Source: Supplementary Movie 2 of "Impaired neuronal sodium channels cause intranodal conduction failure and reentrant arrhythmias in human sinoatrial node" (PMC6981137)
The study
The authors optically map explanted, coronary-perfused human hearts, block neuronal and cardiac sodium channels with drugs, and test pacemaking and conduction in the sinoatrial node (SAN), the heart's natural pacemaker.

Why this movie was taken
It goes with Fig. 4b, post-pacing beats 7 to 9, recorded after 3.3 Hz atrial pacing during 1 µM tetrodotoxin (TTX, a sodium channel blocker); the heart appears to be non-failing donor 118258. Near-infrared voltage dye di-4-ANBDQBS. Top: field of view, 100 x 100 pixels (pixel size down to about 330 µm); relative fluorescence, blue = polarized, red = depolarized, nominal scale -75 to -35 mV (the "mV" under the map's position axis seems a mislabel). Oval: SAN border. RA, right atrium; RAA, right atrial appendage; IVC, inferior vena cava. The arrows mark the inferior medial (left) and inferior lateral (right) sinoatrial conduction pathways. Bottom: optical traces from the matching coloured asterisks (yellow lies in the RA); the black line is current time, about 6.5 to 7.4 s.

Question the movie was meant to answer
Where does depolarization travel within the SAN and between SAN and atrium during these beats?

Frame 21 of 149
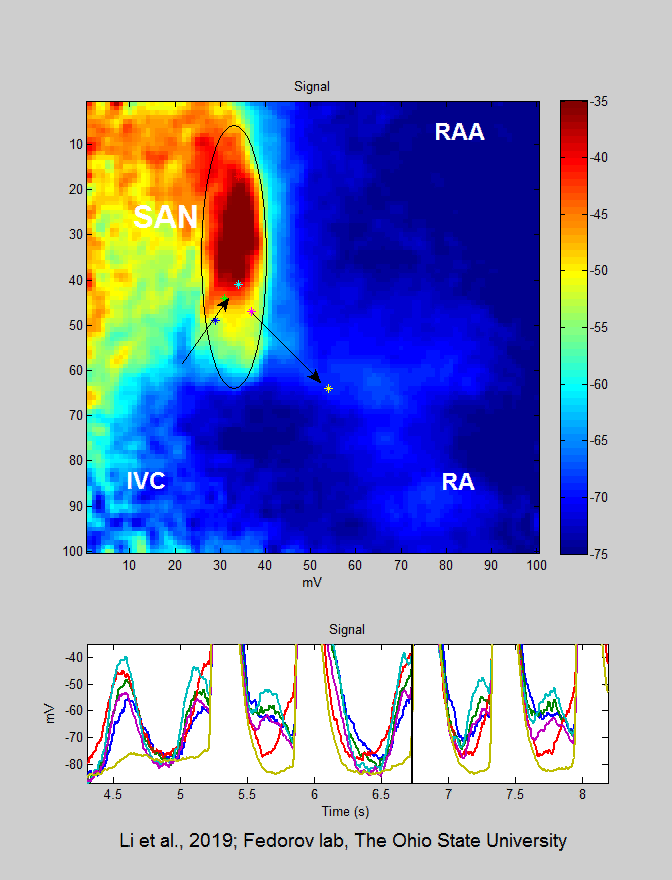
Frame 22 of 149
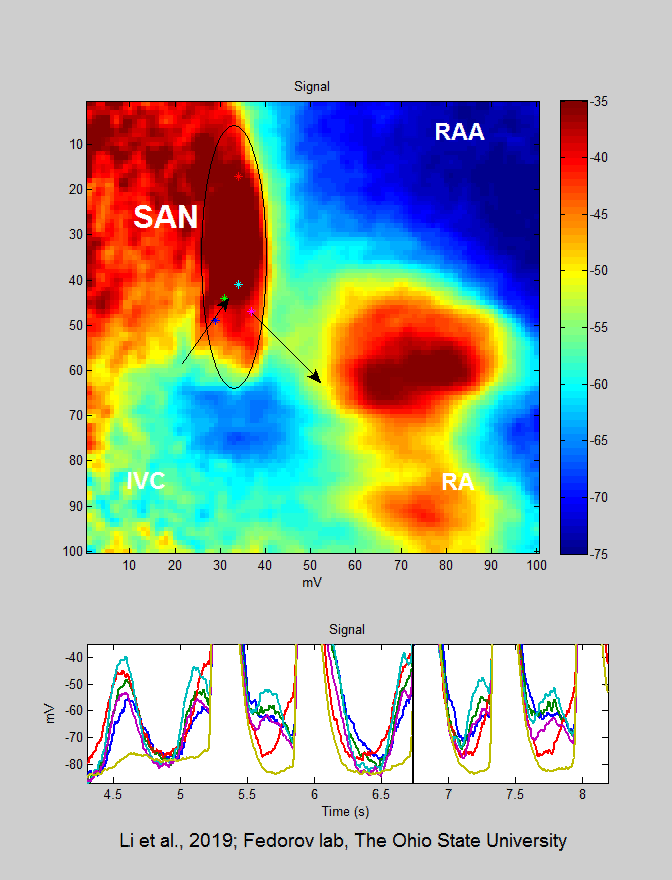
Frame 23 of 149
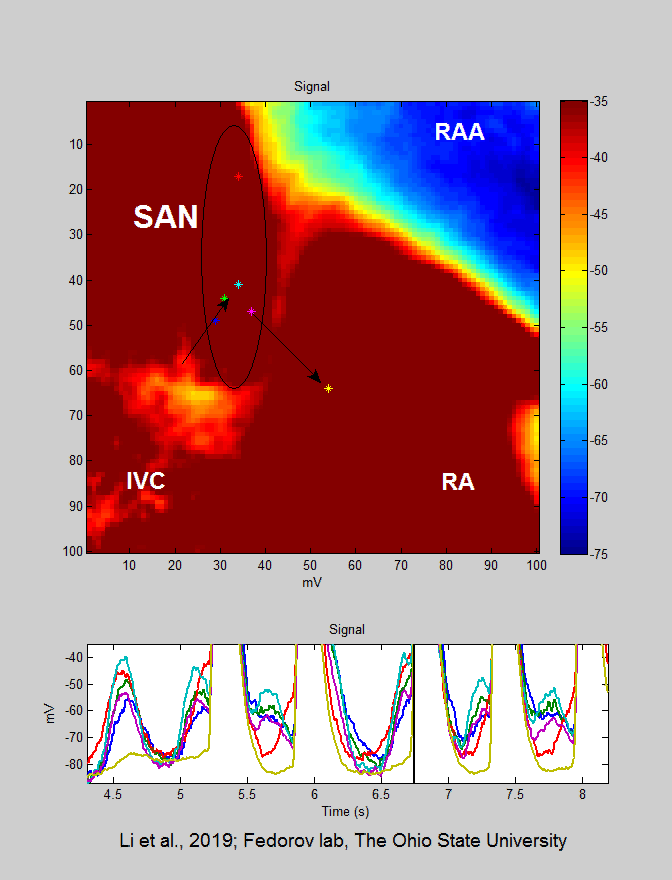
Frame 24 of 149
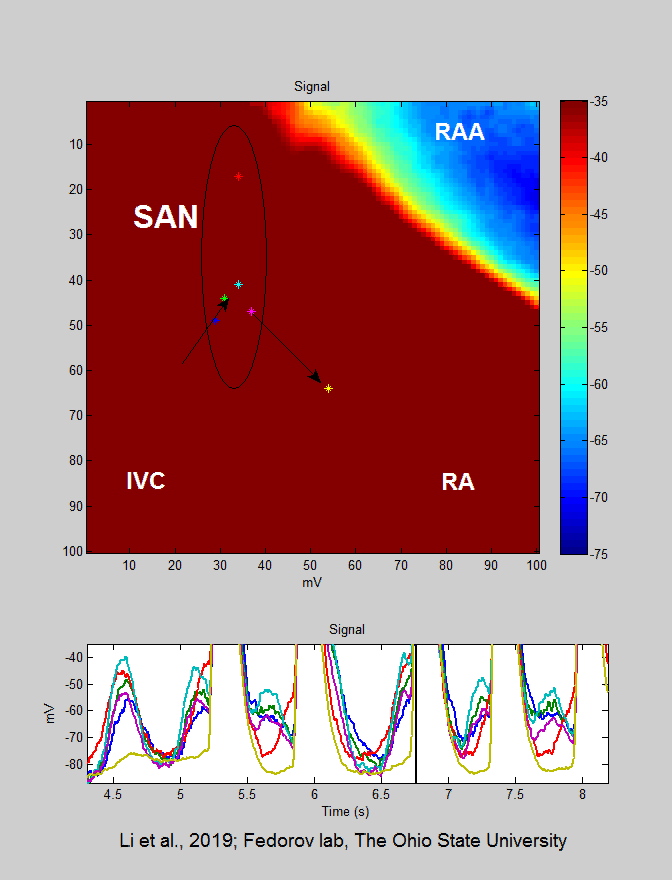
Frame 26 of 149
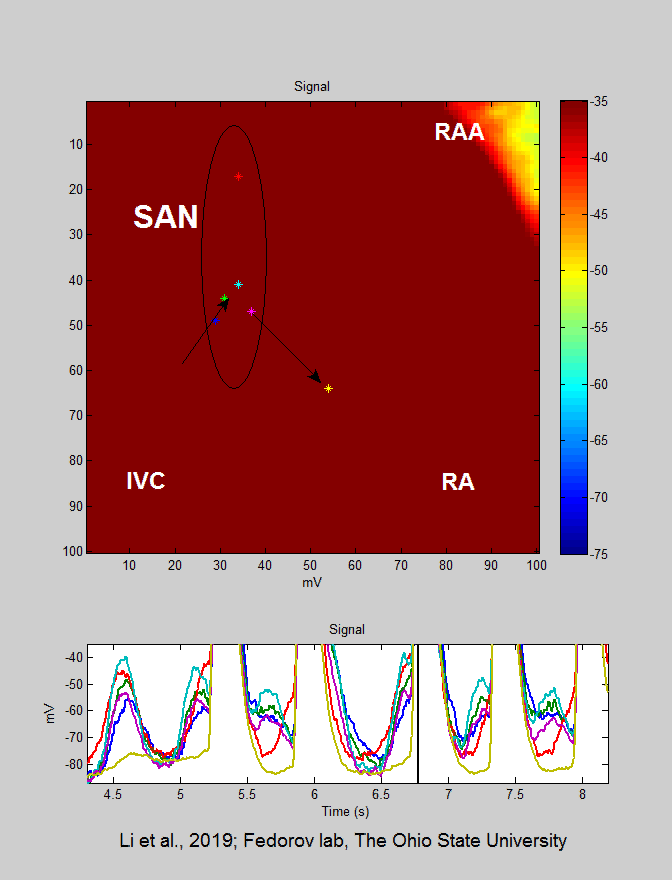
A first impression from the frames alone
The atrium fires when excitation is strongest in the superior-middle node, while the nodal end of the proposed exit pathway is stalled or past its crest. Seen: in both beats the depolarization maximum moves superiorly just before capture and lies at nearly the same superior-middle position when the first atrial foot appears (frames 20-21 and 80). At those moments the inferior node is stalled near -50 to -60 mV, and its start-of-pathway site has sagged or crested. At frame 80 the atrial foot is a wedge touching the lateral nodal border from its upper part down to beyond the pathway end. The inferior node jumps only with the atrium (frames 22 and 81). Inference: exit may be gated by arrival at a more superior or deeper lateral connection, with the inferior node driven secondarily by the atrium. The marked inferior lateral exit would then need to be intramural.

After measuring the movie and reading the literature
Atrium fires as nodal brightness drifts upward
In one drug-slowed human heart the atrium fires after the brightest zone of the pacemaker has drifted upward (3 of 3 mapped beats), but in 2 of those 3 beats it first lights up low and to the side, so the upper zone is probably not the trigger.

What cannot be tested comes first. The sinoatrial node talks to the atrium through thin pathways. No signal inside such a pathway is visible here, frames are 10 ms apart, node and atrium overlap in the light, and nothing was ablated. The cause of the delay is therefore inferred, from one heart.

The observation is partly confirmed. In 3 of 3 mapped beats, including beat 9, which the first reader did not see, the brightest part of the node drifts from about row 38 to rows 22-26 before capture. The start of the drawn exit pathway (magenta) is past its crest in 3 of 3, but by only 1.1 and 0.6 units in beats 7 and 8, against 5.6 in beat 9 (noise about 0.3 per frame). The far inferior node had not crested in beats 7 and 8. In trace panels the magenta crest comes 45-209 ms before the atrium in 6 of 6 capturing beats.

The atrial foot does not generally lie beside the superior-middle node. It hugs the lateral border in 1 of 3 beats (beat 8), and even there is strongest at row 51. In the other 2 it is strongest at (61,63) and (62,62), just beyond the drawn pathway.

Superior gating is not supported. In each of 3 blocked beats the superior level exceeds 4 of the 6 levels that preceded capture, and in the 1 mapped blocked beat the maximum also drifts up, to (22,33). This shows that superior excitation is not sufficient. It does not by itself favour the inferior route, because central and inferior signals are equally strong in blocked beats. The superior delay is even slightly less scattered than the magenta delay (SD 41 vs 64 ms, p = 0.34). What favours a lower exit is the position of breakthrough, 2 of 3 beats.

My reading, about 60%, is slow exit through inferior or middle lateral pathways while another limb climbs the node. Atrial firing by coincidence (13%), display effects (20%) and superior gating (7%) remain.

The paper contains most of this. Fig. 4c draws competing superior and central pacemakers for beat 7 and a middle lateral exit for beat 8, which the movie description omits. Fig. 2 shows the same heart under TTX with conduction times of 125-346 ms, two lateral exits in one beat and a late superior node. The nearest other paper opened, PMC10760897, models exit shifts with sodium current while the leading pacemaker stays put. Left over is a small descriptive point: in 2 of 6 capturing beats (6 and 9) the inferior node had largely recovered before the atrium fired.

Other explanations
(a) Superior or deep connection gated by the superior wave, as a general rule, about 7%. For: superior signal rising or high before 6 of 6 captures; delay somewhat less scattered (p = 0.34). Against: each of the 3 blocked beats (red crests -51.9, -45.3, -45.4) exceeds 4 of the 6 captured red levels, so superior excitation is not sufficient; far inferolateral breakthrough in 2 of 3 beats. Beats 5 and 7, with the highest red levels of all, did capture.
(b) Middle lateral exit in beat 8 alone, about 60% for that 1 beat (not added to the others; a variant of the best explanation). For: lateral wedge and the paper's own drawing. Against: 10 ms frames cannot order sites along the wedge, and its strongest change is at row 51, low on the border.
(c) Independent atrial firing coinciding with nodal waves, about 13%. For: in beats 7 and 9 the breakthrough lies well lateral to the node; delays vary. Against: a nodal crest precedes all 6 captures.
(d) Mainly display effects, about 20%: raw amplitude is not activation time, node and atrium overlap, clipping at -35 and -75. For: small sags in 2 of 3 beats; clipped maximum in beat 7. Against: 5.6-13.2 unit fall in beat 9 against 0.3 noise.

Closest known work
PMC6981137 (source, opened): the same beats; multiple exits, competing pacemakers, late superior node, long conduction times. It does not comment on where brightness peaks at capture.
PMC10760897 (opened, passages; nearest other paper): human SAN model with ex vivo maps. Changing sodium current in the pathways moves the exit among lateral pathways with the leading pacemaker unchanged; under adenosine a tail pacemaker exits by the superior lateral pathway with SACT 318-370 ms. Same principle; no beat-by-beat amplitude pattern.
PMC4325882 (opened, passages): review with canine SAN macro- and micro-reentry and decremental exit; canine.
PMC5584965 (opened, passages): 3D exit-pathway and reentry model; no TTX beats.
PMC7770336 (opened, passages): competing superior and inferior pacemakers in rat and human; no exit delay in passages read.
Left as new: only the description that in 2 of 6 capturing beats (6 and 9) the inferior node had fallen to about -71 to -73 before the atrium fired.

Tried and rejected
Fixed superior-to-atrium delay or level: none. Comparison of delay scatter between superior and magenta sites: not significant, p = 0.34, n = 6. Use of blocked-beat amplitude to favour the inferior route: withdrawn, because inferior and central signals are equally strong in blocked beats. Half-rise timings in a check are biased by truncation at capture. A check used a wrong trace-axis calibration and is discarded. A check rows below 32 in beat 9 are invalid (minimum at window end), and its interpolated maps rest on 10 ms frames, used for broad location only. The crest search in a check excluded the last 30 ms before capture, so late crests (green and blue in beat 7) were taken from a check. Literature search by title and abstract only.

